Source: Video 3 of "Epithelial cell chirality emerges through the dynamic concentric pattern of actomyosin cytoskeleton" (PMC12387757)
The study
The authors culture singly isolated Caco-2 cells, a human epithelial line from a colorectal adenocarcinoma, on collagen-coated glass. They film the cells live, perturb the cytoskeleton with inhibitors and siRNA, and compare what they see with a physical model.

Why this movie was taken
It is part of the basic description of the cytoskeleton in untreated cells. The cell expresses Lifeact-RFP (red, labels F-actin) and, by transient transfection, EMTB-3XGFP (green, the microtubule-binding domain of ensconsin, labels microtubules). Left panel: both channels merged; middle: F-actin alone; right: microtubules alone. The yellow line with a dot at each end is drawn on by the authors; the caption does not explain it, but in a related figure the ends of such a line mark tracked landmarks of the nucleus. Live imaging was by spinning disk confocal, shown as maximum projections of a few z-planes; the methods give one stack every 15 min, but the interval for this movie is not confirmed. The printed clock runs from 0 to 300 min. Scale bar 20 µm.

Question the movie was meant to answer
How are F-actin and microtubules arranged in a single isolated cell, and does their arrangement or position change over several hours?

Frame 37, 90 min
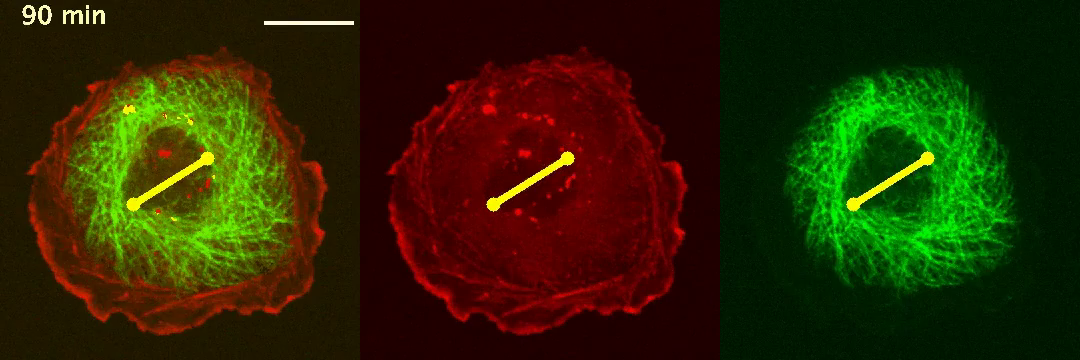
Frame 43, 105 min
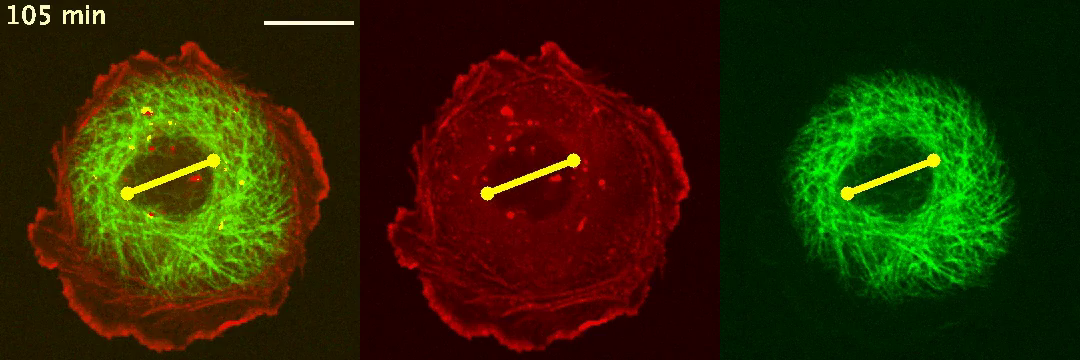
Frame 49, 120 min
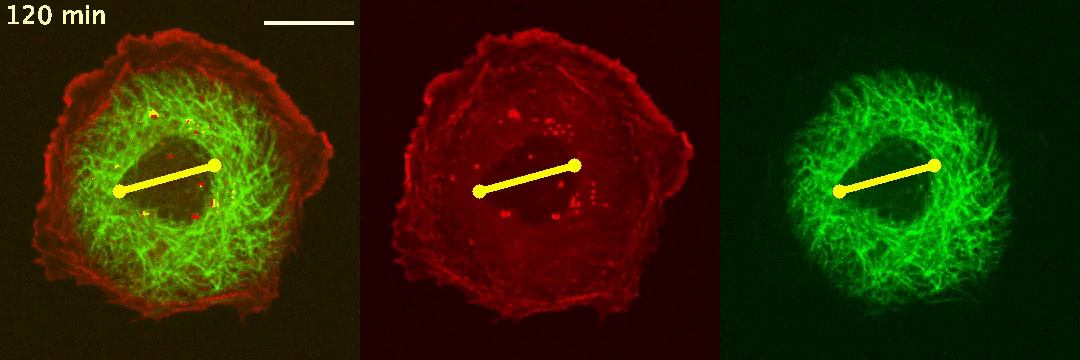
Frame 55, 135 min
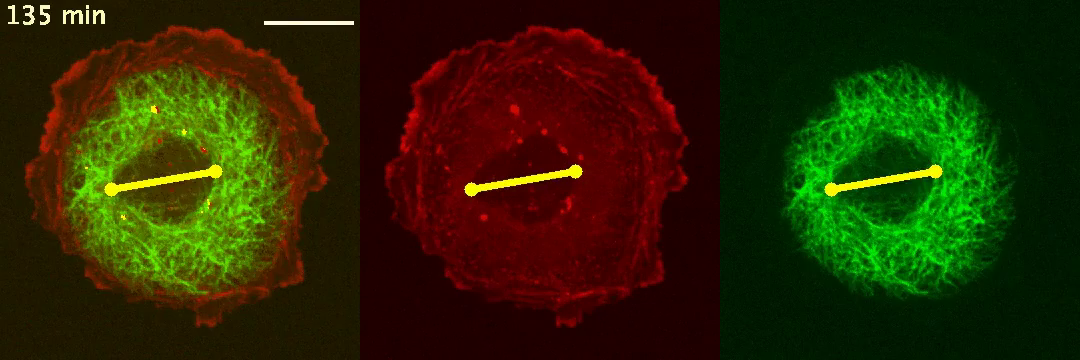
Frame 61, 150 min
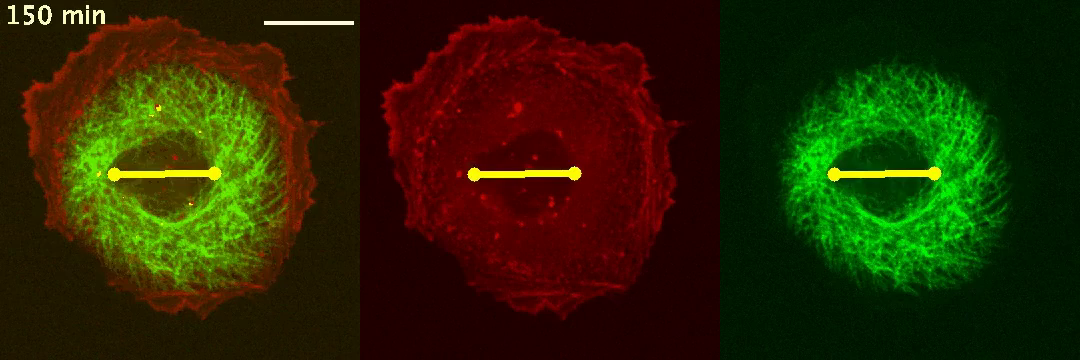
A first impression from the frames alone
The nucleus pivots about one pole instead of spinning about its centre, then changes mode. From 90 to 240 min the landmark nearest the cell's right flank moves only about 7 µm in total. The opposite landmark sweeps about 23 µm (my reading of the drawn dots). The asymmetry already exists during fast turning (roughly 14 vs 27 µm from 0 to 75 min), and the same landmark always travels less. After 240 min the two move about equally (about 7 µm each), although angular speed hardly changes. The notes describe a small loop of the nuclear centre, but not that the instantaneous pivot stays on the same side of the nucleus. Inference: either the nucleus sits off-centre in a swirling cytoplasm with one pole near the swirl axis, or one pole is tethered and the other is dragged. A change of pivot without a change of speed suggests that position and torque are controlled separately.

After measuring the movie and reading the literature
Rotating nucleus circles around an off-centre axis
In two untreated cells the turning nucleus seems not to spin exactly about its own middle: its centre travels on a circle about 3-4 µm in radius (clear in one cell, borderline in this one), and the apparent late change of pivot in this cell is explained by movement of the whole cell.

Limits first: the orbit described here is clear in one untreated cell, borderline in this one, and absent in two treated cells. The decisive test, an independent flow axis, could not be completed.

The first reader noticed that one marked end of the rotating nucleus travels much less than the other, and proposed a pivot about one pole followed by a change of mode. The raw observation is right. The quiet mark travels 13.1, 7.5 and 7.0 µm in the three periods against 26.8, 22.7 and 7.4 µm, more asymmetry before 240 min than hand jitter of up to 1.1 µm around a centred spin would give.

The marks are not rigid landmarks: their separation varies between 17.9 and 23.3 µm. I therefore located the nucleus itself, as the hole in the microtubule ring and as a dark disc in the actin channel with the drawn line masked. Both show the effect in milder form. The axis lies 1.5-3.5 µm from the nuclear centre, inside a nucleus of about 10 µm radius, at 203-208 degrees in the nuclear frame, on the quiet mark's side. A fixed axis with a body-fixed offset of about 3 µm explains 77-79% of the movement of the nuclear centre; the opposite sense explains 11%. A random walk still reaches this fit about 4% of the time, and across six tests that is not significant.

The offset from the microtubule ring (about 2.3 µm) turns 280-310 degrees, broadly with the nucleus (224) and a cytoplasmic granule (about 280). The simplest reading, inferred and untested, is an off-centre nucleus carried by turning cytoplasm. Against it, the locking is imperfect, and relative to the noisy cell outline the offset does not turn with the nucleus. Centred spin plus drift remains a serious rival.

A tethered pole fits poorly: that pole moved 13 µm early on and the axis is not at the pole. The change after 240 min needs no new mechanism. Ring and cell shift about 3 µm to the right, and the pivot offset falls from 11.2 µm in the laboratory frame to 4.0 or 3.1 µm in the ring or cell frame.

Of five other movies, one repeats the orbit: untreated Video 1 (radius 4.1 µm, p=0.002), with the nucleus checked against DIC. Nocodazole and blebbistatin cells do not; CK666 and SMIFH2 could not be measured reliably.

The source paper measures angle and speed, states that the nucleus always rotates around its own centre and uses an axisymmetric model. The orbit would be a modest correction. I found no report of it in a limited search. It needs a nuclear label, shorter intervals and many cells.

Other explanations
1. Centroid spin plus unrelated drift of nucleus and cell (about 30%). For: p only 0.04; equal net displacements in the cell frame at 90-240 min; 240-300 min explained by drift; nocodazole cell negative. Against: pivot at 203-208 deg in the nuclear frame in three windows; Video 1 (p=0.002).
2. One pole tethered, the other dragged (about 5%). For: A almost stops at 135-225 min (steps mostly 0.2-0.8 µm). Against: A travelled 13 µm at 0-75 min; it moves 9.6 µm net in the ring frame at 90-240 min; the pivot is 2-3.5 µm from the centre, not 10. No tether was tested.
3. Hand-placed dots as the whole cause (about 5%). For: line length varies; dots overstate the offset. Against: two estimates of the nuclear centre that do not use dot position as the centre show the offset. The angle still comes from the dots; long axis (about +74 vs +62 deg, 150-300 min) and granule agree only roughly.
4. True mode change at 240 min, position and torque controlled separately: not supported; ring or cell drift of about 3 µm accounts for it, and 24 deg of turning fixes a pivot poorly.

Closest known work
PMC12387757 (source, opened) is the nearest: clockwise nuclear rotation with co-rotating cytoplasm is already there. What is left as new is only the off-centre orbit, against its statement of centroid spin. It cites Kumar et al. 2014 (actomyosin active-fluid model of nuclear rotation), known to me only through that summary.
PMC10942803 (opened, keyword search only, no match): organelle positioning and chirality in myoblasts.
PMC6432717 (not opened, abstract only): chiral actin swirling in confined cells.
Ten searches found no measurement of the nuclear pivot; they cover titles and abstracts of open papers only, and did not retrieve the classic nuclear-rotation papers.

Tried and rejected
- Dots as rigid nuclear features: length varies 17.9-23.3 µm.
- Cell outline as frame: noisy (raw 90-240 min paths 24.1 vs 29.9 µm); its results run partly against the orbit and are reported above.
- Granule path as flow axis: unstable between windows.
- First segmentation in the other movies bent round the drawn line; its body-frame coherences are not used. Replaced by a disc fit ignoring drawn pixels; CK666 fit then failed on DIC.
- Pivot mode change at 240 min: removed by ring or cell frame.
- Tether at A: pivot too near the centre.

